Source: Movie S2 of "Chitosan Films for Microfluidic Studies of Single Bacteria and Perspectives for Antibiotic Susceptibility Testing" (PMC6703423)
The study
The authors coat glass slides with thin films of chemically defined chitosan, mount them under microfluidic channels, and test how bacteria behave on them, as a possible tool for single-cell imaging and antibiotic testing.

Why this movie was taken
It examines the contact between bacteria and one coating from their library, C5 (degree of acetylation 52.2%, 156 kDa). The cells are the laboratory strain E. coli K-12 in LB medium; no antibiotic treatment is described for this movie. No fluorescent marker is used. Two views are shown side by side: left, Nomarski (differential interference contrast, DIC), which shows the cells and their three-dimensional arrangement; right, reflection interference contrast microscopy (RICM), in which places where a cell is in close contact with the surface appear dark. The printed clock runs from 0 to 182 min over 92 frames, so about 2 min apart. No scale bar is visible in the frames supplied.

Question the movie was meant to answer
Where along their bodies do the bacteria touch the coated surface, and does this contact change over time?

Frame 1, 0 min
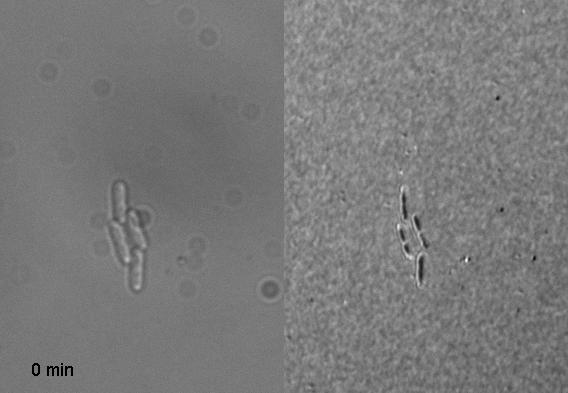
Four rod-shaped E. coli lie flat on the chitosan as a small staggered group, probably sisters and cousins descended from one attached cell. Each rod is a stiff peptidoglycan cylinder inside an outer membrane whose lipopolysaccharide is negatively charged. In E. coli generally, new wall is inserted along the sides, so the cell lengthens at nearly constant width until an FtsZ ring directs constriction at mid-cell; in rich LB at 37 °C this cycle takes roughly 20 to 30 min. Chitosan can hold such cells through its protonated amines, but about half the amines in C5 are acetylated and few of the rest would be charged near neutral pH, so the attraction is probably moderate. The experiment asks how a growing, dividing body keeps its grip on this film.

All four cells are already in close contact, each giving a dark RICM zone along its long axis. The contact strips are narrower than the bodies, as expected for a cylinder resting on a plane. In the upper and lower cells the strip is continuous, whereas in each of the two middle cells it is broken near mid-length. Those two are probably preparing to divide, their envelope drawing away from the film at the septum, although DIC shows no obvious deep constriction yet.

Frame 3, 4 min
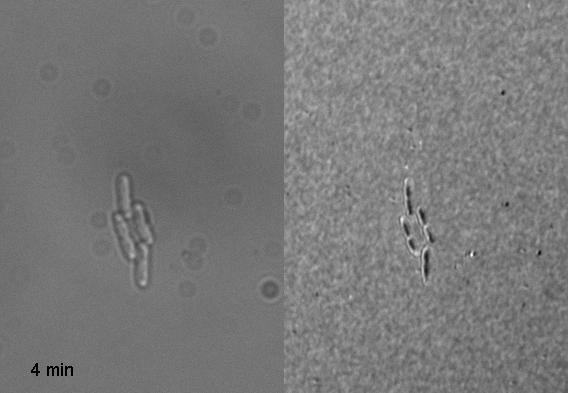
The four cells are elongating while they stay attached. Measured against marks on the film, the group's two outer ends have moved slightly apart, about 4% of its length. The whole group shifts together with those marks, so this is stage drift and not sliding over the chitosan. Lateral wall synthesis is the likely driver. Because each cell keeps its dark contact zone while lengthening, the grip must tolerate growth, probably through many weak bonds that break and re-form.

Contact stays interrupted near the middle of both central cells. The gap is now a little clearer in the right-hand one, which fits progressing septation, although DIC still shows no unmistakable cleft. The persistence of both gaps at the same relative place makes chance patchiness in the film less likely. The upper cell's strip now has a faint mid-length thinning, possibly an early sign of the same process but too slight to be sure. The lower cell's contact remains essentially continuous.

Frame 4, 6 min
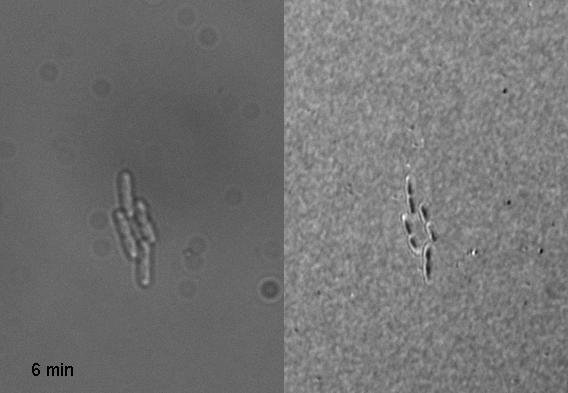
The upper cell has now probably begun constricting at its middle. Its contact strip, only faintly thinned at 4 min, has split into two dark segments of similar length, which supports the earlier tentative reading. In E. coli, the FtsZ ring guides septal wall synthesis inward and the Tol-Pal system helps pull the outer membrane along with it. A shallow furrow would lift the envelope off the chitosan at that point while both future daughters stay held. DIC shows no clear cleft in this cell yet, so RICM is probably sensing the furrow while it is still very shallow. Patchy loss of adhesion is less likely, because the break lies at mid-length and both halves remain dark.

Both central cells keep their gaps. The lower cell's strip is still joined but may be narrowing midway. This close but uneven timing fits related cells drifting slightly out of step.

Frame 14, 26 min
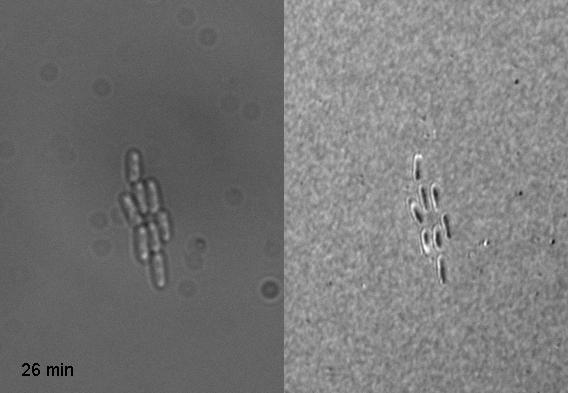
All four cells have divided into eight daughters that remain attached while growing. The lower cell's suspected narrowing opened into a clear contact gap by 8 min, so it followed the others closely. A cleft becomes visible in DIC only at about 8–10 min in the left middle cell, 16–18 in the upper and 20–22 in the lower, roughly 10–14 min after the contact gap in the latter two. This supports reading the gaps as early furrows. By 20 min the inner daughters of the upper and lower cells lie beside daughters of the two middle cells, turning the staggered file into a compact raft. Elongating siblings probably push each other past their neighbours, so adhesion must allow lateral sliding. Summed cell length rises by roughly 40–50% in 20 min, implying a doubling time of about 35–40 min.

Contact also changes within daughters. From about 12 to 22 min the uppermost daughter kept only its inner half dark and the right-hand one only its outer tip. By 26 min the right-hand one has a long dark strip again, while the uppermost has regained only part of its own. Separation or crowding probably tilted them off the chitosan before they settled. Loss of adhesion is unlikely, since each kept an anchored end.

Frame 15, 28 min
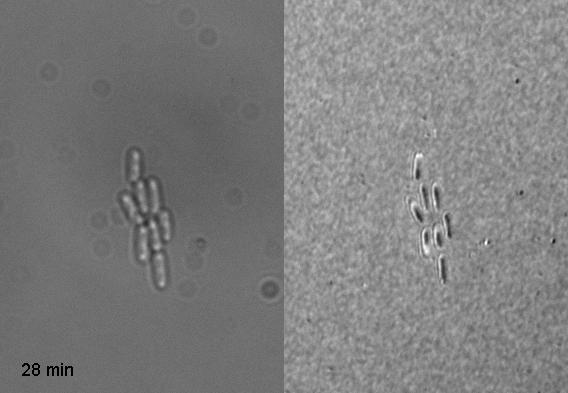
The eight daughters remain attached and change little in these 2 min; the DIC view shows the same compact raft. At most, its ends spread slightly relative to the film, as expected from about 5% of one doubling.

The persisting pattern matters more: several daughters are held by only part of their length. The left flank cell and the lower-left cell each keep a dark patch toward the raft's middle, while their outer ends stay bright, probably because those poles sit slightly above the chitosan. The uppermost cell is held the same way, with its outer pole still not in clear contact. The neighbour of the lower-left cell may be lifting its inner pole, since its dark patch shortens a little, but one interval cannot settle that. Crowding probably levers these stiff rods into a tilt.

No daughter shows a clear new mid-length gap, so the next constriction is not yet evident.

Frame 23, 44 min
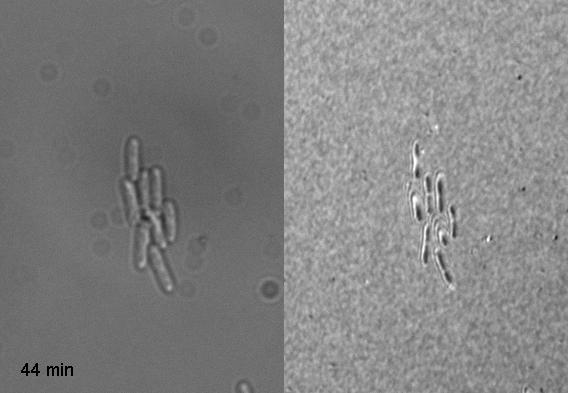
The eight daughters are growing toward the next division, and at least two have probably begun septating. Individual cells lengthen by roughly 30%, with no new separation visible in DIC. The uppermost cell first extended its contact to its outer pole, then by 42 min lost it at mid-length, as did the left cell of the pair below it. Both gaps are clear at 44 min. The uppermost cell's gap comes about 36 min after its mother's, matching the estimated doubling time. The lower-left and lowest cells show only faint thinnings.

Contact is also lost and regained at poles. The lower-left cell settled along nearly its whole length by 38 min, whereas its neighbour's inner pole rose, leaving a short dark patch bordered by curved fringes, which confirms the suspected lift. The left flank cell swung alongside the pair between 38 and 42 min, its outer end still raised. Probably growth pressure levers it around its held inner part, so adhesion acts as a yielding pivot.

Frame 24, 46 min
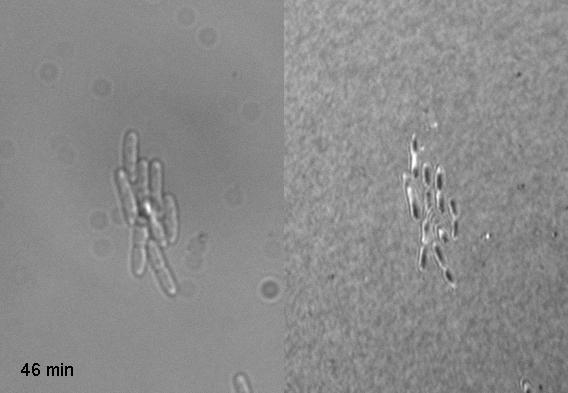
Six of the eight cells now appear to be septating, so this generation is dividing nearly in step. The uppermost cell and the left cell of the pair keep their gaps. The pair's right cell, the right flank cell, the lower-left cell and the lowest cell have each gone from a joined strip to two dark segments. Repetition at mid-length in neighbours points to furrows lifting the envelope while both future daughters stay held. In DIC the lower-left cell now shows a faint cross-line and the lowest cell a shallow notch at the same places, but no certain separation, so most are probably still constricting. The left flank cell and the tilted inner cell keep only short contacts near one end; their middles sit too high for RICM to reveal a furrow.

The timing needs caution: several cells are roughly 20% longer, against about 4% expected in 2 min, the film itself shifts further than usual, and the image contrast changes abruptly. The extra length also appears as contact segments lying further apart, which refocusing would not readily produce. Several minutes of growth therefore probably went unrecorded, so the gaps may have opened less suddenly than they seem to.

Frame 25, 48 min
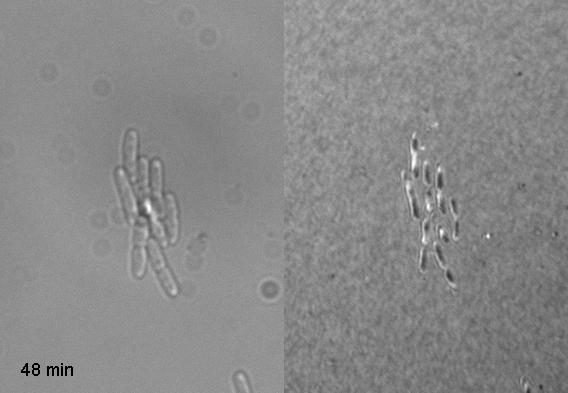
The septating cells are moving from a shallow furrow to a real cleft. In the lowest cell, the mid-length notch is sharper in DIC and coincides with the gap between its two contact segments; the lower-left cell has a similar junction, already faintly present at 46 min. This supports reading the RICM gaps as constriction, although neither view shows whether the cytoplasm is sealed. The raft lengthens only about 2%, close to ordinary growth, so the larger jump before 46 min was not a lasting change of growth rate. The gaps persist through this calmer interval, so they are not flicker.

Contact is also being redistributed. The left flank cell's dark strip reaches further toward its outer end, probably because that raised part is settling. In the neighbouring pair, the left cell's inner half loses some contact and brightens near its inner pole, perhaps because it is squeezed against the tilted cell, which remains lifted at the crowded centre.

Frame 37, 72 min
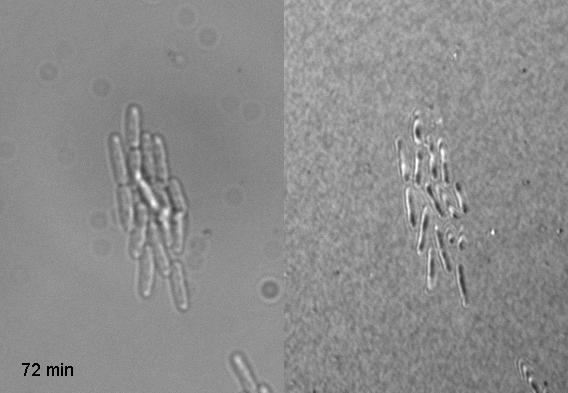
The septating cells have completed division and their daughters are growing. At least seven of the eight have split, which confirms that the mid-length RICM gaps marked future division sites. Most new neighbours come apart between about 52 and 60 min. The left flank cell, previously too tilted to read, shows its own contact gap by about 52 min and a cleft in DIC only at 62–64. The tilted central cell still gives only a small dark patch ringed by fringes, so its division is unresolved.

Separation also lets daughters re-align. The lowest cell bends at its septum by 56 min, then its daughters swing nearly parallel to the raft, slide past neighbours and regain almost full-length contact. The raft grows about 20% in both length and width, so new cell length is being packed sideways.

Crowding still decides who stays down. A central daughter turns diagonally and regains a long contact strip, whereas the right flank's lower daughter loses most of its strip after 60 min and gains curved fringes, probably levered up against the tilted cell. The uppermost cell's outer pole stays raised.

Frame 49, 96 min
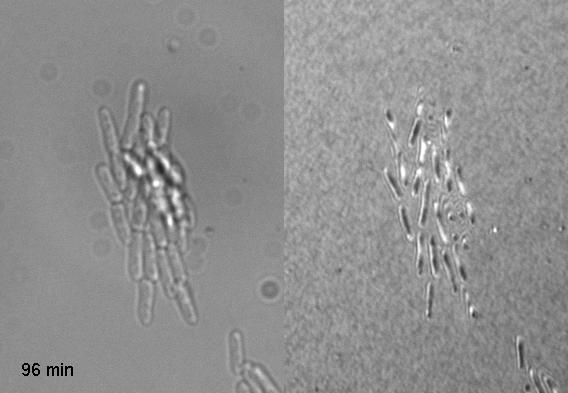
The raft has gone through another round of division and is beginning to grow upward as well as outward. Mid-length contact gaps open first at 74–78 min, in a lower central cell and in the right-hand cell behind the tip, then at 80–84 min in the two left flank cells and other lower cells. That is some 30–40 min after the previous set, in keeping with the doubling estimate. By 96 min most of these pairs are separate in DIC, and the lower left flank daughters splay outward.

The raft lengthens by roughly a fifth and widens slightly more, yet central cells lose ground. The diagonal daughter's long contact turns bright along its upper half from about 80 min and is broken up by 88, fringes spread around it, and overlapping, high-contrast bodies fill the centre in DIC. Growth pressure is probably peeling inner cells off the chitosan; in E. coli colonies grown under agarose, such compression starts a second layer near the centre (PMC4208374).

Edge cells have room to recover. The lower-left cell's outer daughter lifts, shows fringes until 92 min, then lies flat by 94 min, while its right-hand counterpart is held mainly by its outer tip.

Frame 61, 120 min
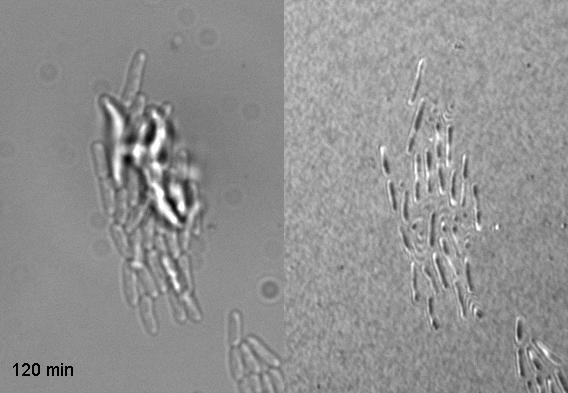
The microcolony is becoming two-layered: some cells are forced on top of the raft, and those left below settle back onto the chitosan. The upper-left flank cell, whose mid-length gap opened at 82–84 min, shows this most clearly, probably as a still-joined pair. Its last contact patch breaks into fringes by 102 min and is gone by 108, while in DIC the whole body turns high-contrast, bends and overlies its neighbours. A blurred body on the right flank by 114–120 min probably stands above the focal plane.

The outline gains only about 10% in length and slightly more in width, well short of the roughly 50–60% more cell material expected in 24 min, so upward growth probably takes up much of the rest. Growth pressure apparently beats adhesion locally.

Beneath the upper half, fringes give way after 108 min to nearly parallel dark strips, so the central loss I described at 96 min was partly reversible. Escape of some cells likely relieves crowding below. The uppermost cell divides by about 104 min, and its outer daughter, long raised, gains almost full-length contact by 120. Lower down, fringes persist around tilted cells.

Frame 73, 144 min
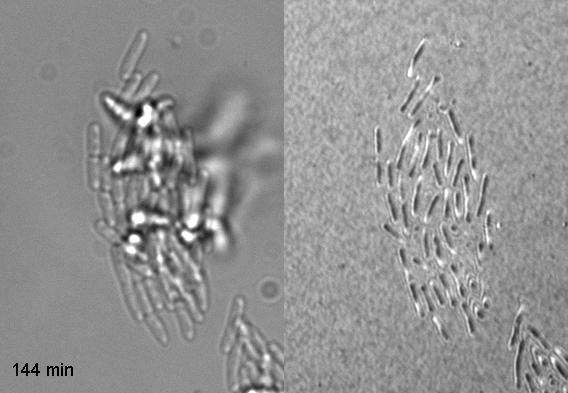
Growth is now pushing cells out of the raft in three dimensions while the layer on the chitosan keeps multiplying. On the upper-left flank, the overlying body becomes two angled segments by 128 min, and the outer one swings past the raft edge, probably as a pivoting daughter. Compact, high-contrast spots from about 132 min are probably cells standing on end. On the right flank, an arm extends, then swings downward by 144 min. Larger blurred bodies spread beyond it from 136 min, with no RICM contact beneath them, so they hang in the medium, probably still joined to the colony; flow may bias them.

Below, contact strips increase clearly while the footprint grows only about 25–30%, so the basal layer is packing more cells as well as exporting some. Just inside the uppermost cell, two daughters lie side by side, both attached. Much of the fringed centre regains dark strips, strengthening the idea that escape relieves crowding; tilted cells persist mainly at the lower right.

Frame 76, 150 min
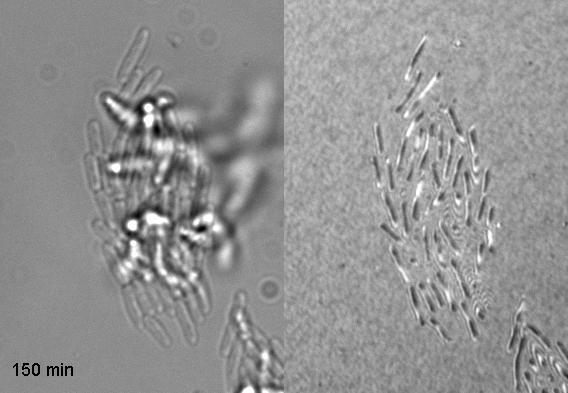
The basal layer is losing some of the grip it had regained, while cells keep escaping upward and outward. Around the right of centre, several dark strips give way to nested fringes from 148 min, and the lower-right fringes also grow, so those cells now slope up from the chitosan. The relief I inferred at 144 min was therefore local and temporary, as continued growth rebuilds pressure. Elsewhere some strips turn bright along much of their length, including one of the side-by-side daughters near the top; these probably rise roughly 100 nm rather than detach completely.

The outline barely expands, although about 12% more cell material is expected in 6 min. The upright cell on the lower left apparently topples across its neighbours by 146 min, spreading the upper layer. The hanging right-flank bodies move steadily outward, still without contact beneath them.

Edge cells keep their hold: the left-flank pair bends at its junction as its ends offset, a right-flank strip splits near mid-length, probably another septum, and the lowest cell regains contact.

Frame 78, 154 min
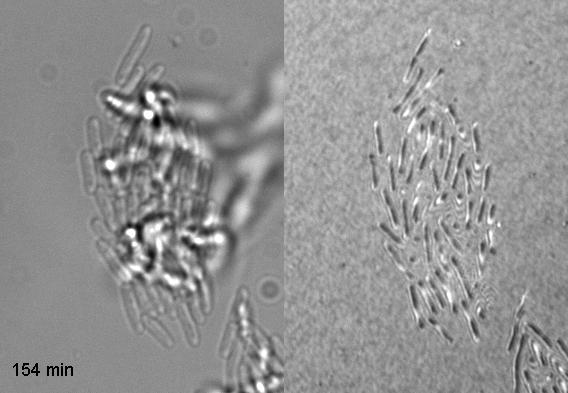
The basal layer is exchanging contact rather than steadily losing it, while growth keeps lifting some cells. The uppermost cell's joined strip has split into two dark segments, probably an early septum. A bright strip in the left centre regains dark contact along part of its length by 152–154 min, and the bright side-by-side daughter near the top darkens toward both ends while its middle stays bright. The rise I inferred at 150 min was therefore brief in places, or partly a focus effect.

Lifting now reaches the right shoulder: one cell's long strip breaks into a short dark piece and a ringed spot, and the flank cell below it keeps its outer half but gains fringes at its inner pole. The central fringes also spread, so these cells probably tilt under crowding.

The outline lengthens only 1–2%, against about 8% more material expected. In the upper layer, the body lying across the left centre fades except for its outer end, probably tilting out of focus. Hanging cells still lengthen outward, while the left-flank pair slides further past each other, both held.

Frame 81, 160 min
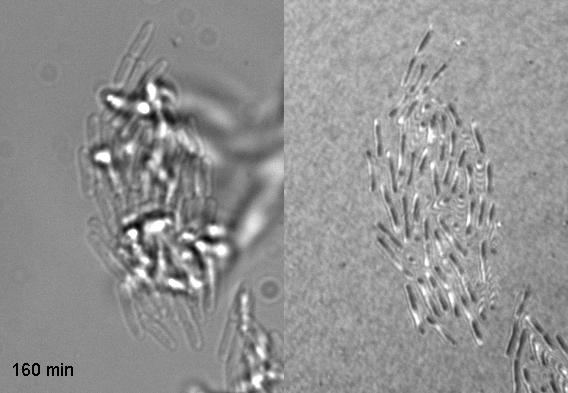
Growth is still feeding the upper layer, while cells at the colony's margin divide and settle. The uppermost cell shows a clear cross-septum in DIC exactly where its contact had split, which confirms the early septum suggested at 154 min; both halves stay dark in RICM. Behind it, the strips of the side-by-side daughters also break into segments, probably another round of constriction, though tilting in this crowded spot is possible.

The lower-left edge cell replaces its patchy, bright contact with one long dark strip, and a right-flank cell near the fringes does likewise, so free space again favours re-adhesion. Just below them, fringes stretch further along the lower-right flank, and contact brightens in the upper centre, so inner cells are still being levered up.

The outline grows only 1–3%, against about 12% expected. Above, the upright left-flank cell shifts outward and leans, a body comes to lie across the lower centre by 160 min, and two parallel cells sharpen on the right flank.

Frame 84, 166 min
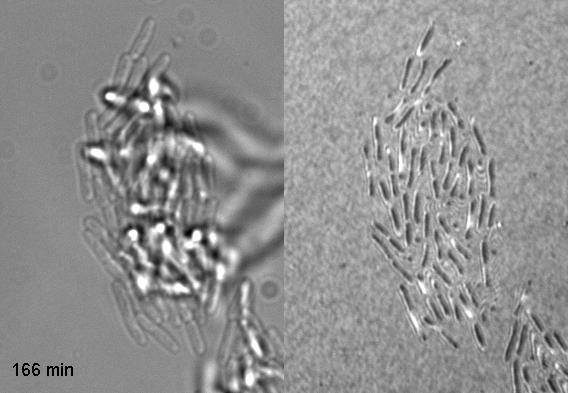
The margin cells are completing divisions and sliding apart while both daughters stay held. At the top, the septum seen at 160 min becomes a true separation: the dark strips move apart, and the outer daughter's inner pole ends up between two neighbours in DIC. The long strip that the lower-left edge cell had regained now appears split near mid-length, probably its next septum.

Re-adhesion at the edge is not permanent. Further down the left flank, a cell swings outward and stays bright along most of its lower half, the part pointing away from the raft, while its upper half remains dark. On the lower right, the fringes weaken rather than becoming dark strips, so those cells probably rise further from the film. The neighbouring colony's tip cell shows a cross-septum in DIC and its strip divides; the outer part then turns bright and fringed while the inner part stays dark, so partial lifting is not peculiar to this colony.

The outline lengthens about 3%, against roughly 12% expected. Above, the left-flank upright cell leans further outward, the body across the lower centre shifts and narrows, and hanging bodies rearrange without contact.

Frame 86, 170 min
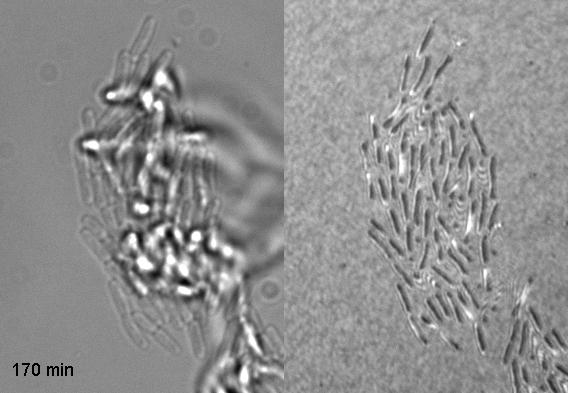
Growth keeps shifting load among the basal cells while the upper layer stands up and thickens. Right of centre, nested fringes spread and an adjoining strip brightens further. Fringes strengthen near the lower left margin, so more cells there are probably being levered off the chitosan. On the lower right flank, a long contact strip keeps its inner half dark while its outer half turns bright, the same pattern of one held end and one raised end.

The left-flank cell that was bright along its lower half at 166 min is regaining contact there, so it now shows two dark segments with a junction between them in DIC. Its lift was therefore temporary, and it is probably dividing. Higher on that flank, another long strip splits in two, possibly a further septum.

The outline grows only about 1%, against roughly 8% more material expected. The body lying across the lower centre contracts to a compact spot by 170 min, probably tipping upright rather than shrinking. Blurred upper cells now seem to overlap the neighbouring colony in projection, without a continuous bridge of contact on the film.

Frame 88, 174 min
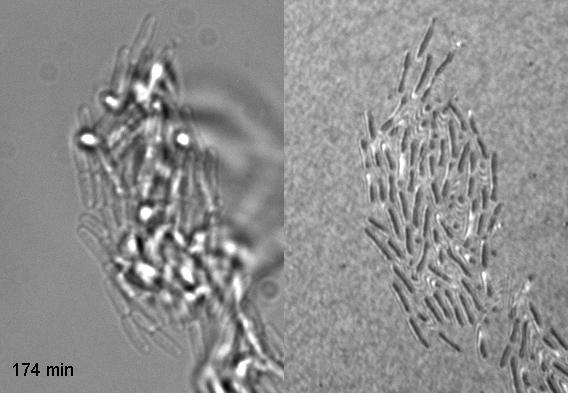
Individual cells in the upper layer are being stood on end, while grip in the basal layer is again traded between neighbours. On the right shoulder, a body lying across the raft shortens at 172 min and becomes a compact spot by 174. It probably tips upright, as I proposed for the lower-centre cell, which stays compact. The rapid change argues against real shrinkage; lateral pressure from growing neighbours is a likely cause.

Below, the upper-left flank cell swaps its bright outer end for a dark strip. At the lower margin, the parallel row and the cell outside it also darken along more of their length, so the lifting I inferred there at 170 min was partly temporary. The lowest right cell does the reverse, keeping mainly its outer end dark while its inner part brightens. Nested fringes strengthen beneath the top of the main raft, suggesting new tilting.

The left cell of the trio behind the tip now shows two dark segments, probably an early septum. The outline grows only 1–2%, against roughly 8% more material expected.

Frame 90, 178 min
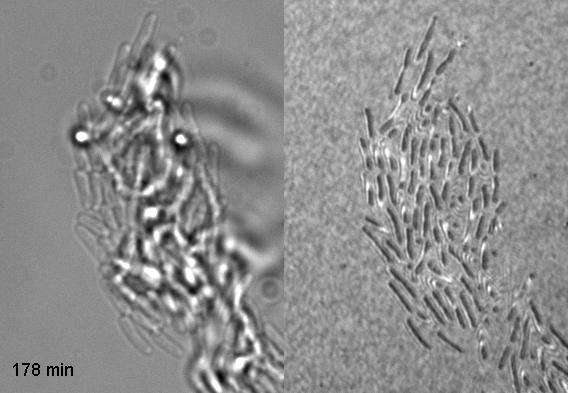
The upper layer is reorganising while its basal neighbours divide and lose some grip. Between 176 and 178 min, jumbled bodies over the upper raft give way to a curved chain around several nearly parallel rods. This is probably buckling or toppling of linked cells under growth pressure, although its suddenness means a slight focus shift could have helped reveal it. The upright left-flank cell leans further outward and the compact right-shoulder cell stays on end; the spot nearest the tip becomes two-lobed, perhaps a dividing or tilting cell.

Behind the tip, the trio's right cell now has two well-separated dark segments, and the left cell's gap has widened, strengthening its septum reading. Both keep contact in their two halves.

On the lower right, a strip breaks into fringes and the lowest cell's dark patch shortens, so lifting continues there. Part of the bright left-centre strip fades while a neighbour brightens, again trading contact locally. The outline grows only about 1%, against roughly 8% more material expected.

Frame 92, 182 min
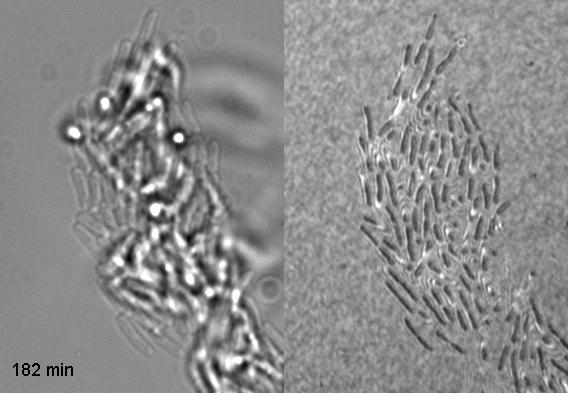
Growth keeps levering cells upright and prying up the crowded basal layer, while marginal cells hold on. The upper cell nearest the tip, two-lobed at 178 min, becomes one compact spot and shifts outward, so tilting now seems likelier than the division I suggested. The upright left-flank cell also moves further out. The curved chain above the raft loses part of its lower arc, probably as bodies tip out of focus.

On the chitosan, the uppermost cell's strip splits into two dark segments, possibly an early new constriction about 16 min after its last separation. In the neck between tip group and raft, one cell's contact turns largely bright, and fringes spread beneath the left centre, so those cells are probably rising.

By this last frame, contact generally follows the cell's long axis, breaks at septa, and is lost and regained as growth tilts and crowds the cells.

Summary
E. coli rods insert wall along their sides, constrict at mid-cell and divide while stuck to chitosan, so growth continually works against adhesion. Four cells at 0 min became eight by 26 min. Six of these showed mid-length contact gaps by 46 min, and at least seven of the eight had divided by 72 min. Another round of gaps opened at about 74–84 min, and most of those pairs were separate by 96. This gives a doubling time of roughly 35–40 min, though a jump in cell length between 44 and 46 min suggests some minutes went unrecorded. Daughters slid past one another while held, packing a file into a raft. From about 80 min, central cells lost contact with the film, and by 102–120 min some lay on top of their neighbours. Afterwards the footprint grew more slowly than the expected cell mass, while cells overlapped, apparently stood on end and hung beyond the right flank. Below, the basal layer kept dividing, losing and regaining grip locally until 182 min. Growth pressure, acting through stiff bodies and yielding bonds, probably explains this, although no force was measured. Layering is not fixed by the coating alone: in another movie of the same study (Movie S6), E. coli on C5 stayed mostly in one layer to about 155 min.

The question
Flat cells touch the film along a narrow strip on their long axis, often nearly to both poles (0 and 120 min). Contact does change: it breaks at mid-length before division (6, 44 and 46 min), leaving both future daughters held. It also shrinks to one end, or gives way to fringes, when cells tilt (44, 160 and 182 min), and can partly return within minutes (150–154 min). In most partly lifted daughters of the first division, the end still in contact was the newer pole, whereas adhesion measured under agarose was stronger at the old pole (PMC5856753). The movie answers clearly where basal cells touch and that contact changes. It answers only partly why: septation is well supported, but crowding is inferred. RICM shows optical proximity rather than bond strength, and late upper-layer cells hide individual histories.

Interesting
First, contact gaps can precede visible clefts: by roughly 10–14 min in the upper and lower cells of the first round, and by about 10–12 min in the left flank cell at 52–64 min. The set at 44–46 min cannot be used, because the recording jumps there and two cells already show notches at 46. Close contact may therefore report early constriction. I am fairly confident; imaging FtsZ and a membrane label alongside RICM would test it, and blocking septation with cephalexin should prevent completed clefts and might leave shallow gaps.

Second, strips reappear beneath the upper raft after 108 min, once neighbours have been lifted. Escape may relieve pressure and let the basal cells re-adhere, although grip later falls again. My confidence is moderate. Under agarose, E. coli mutants with weaker adhesion formed a second layer only at larger colony size (PMC5856753), so stronger grip might bring escape forward here too. Three-dimensional tracking of labelled cells on films of different adhesiveness would test both points.

Third, blurred bodies hang beyond the right flank from about 136 min with no contact beneath them. Cells may stay joined to each other without the film, through unfinished separation or surface adhesins. My confidence is low, because flow or focus could mislead. Changing the flow direction and comparing fimbriae or antigen 43 mutants would test this.

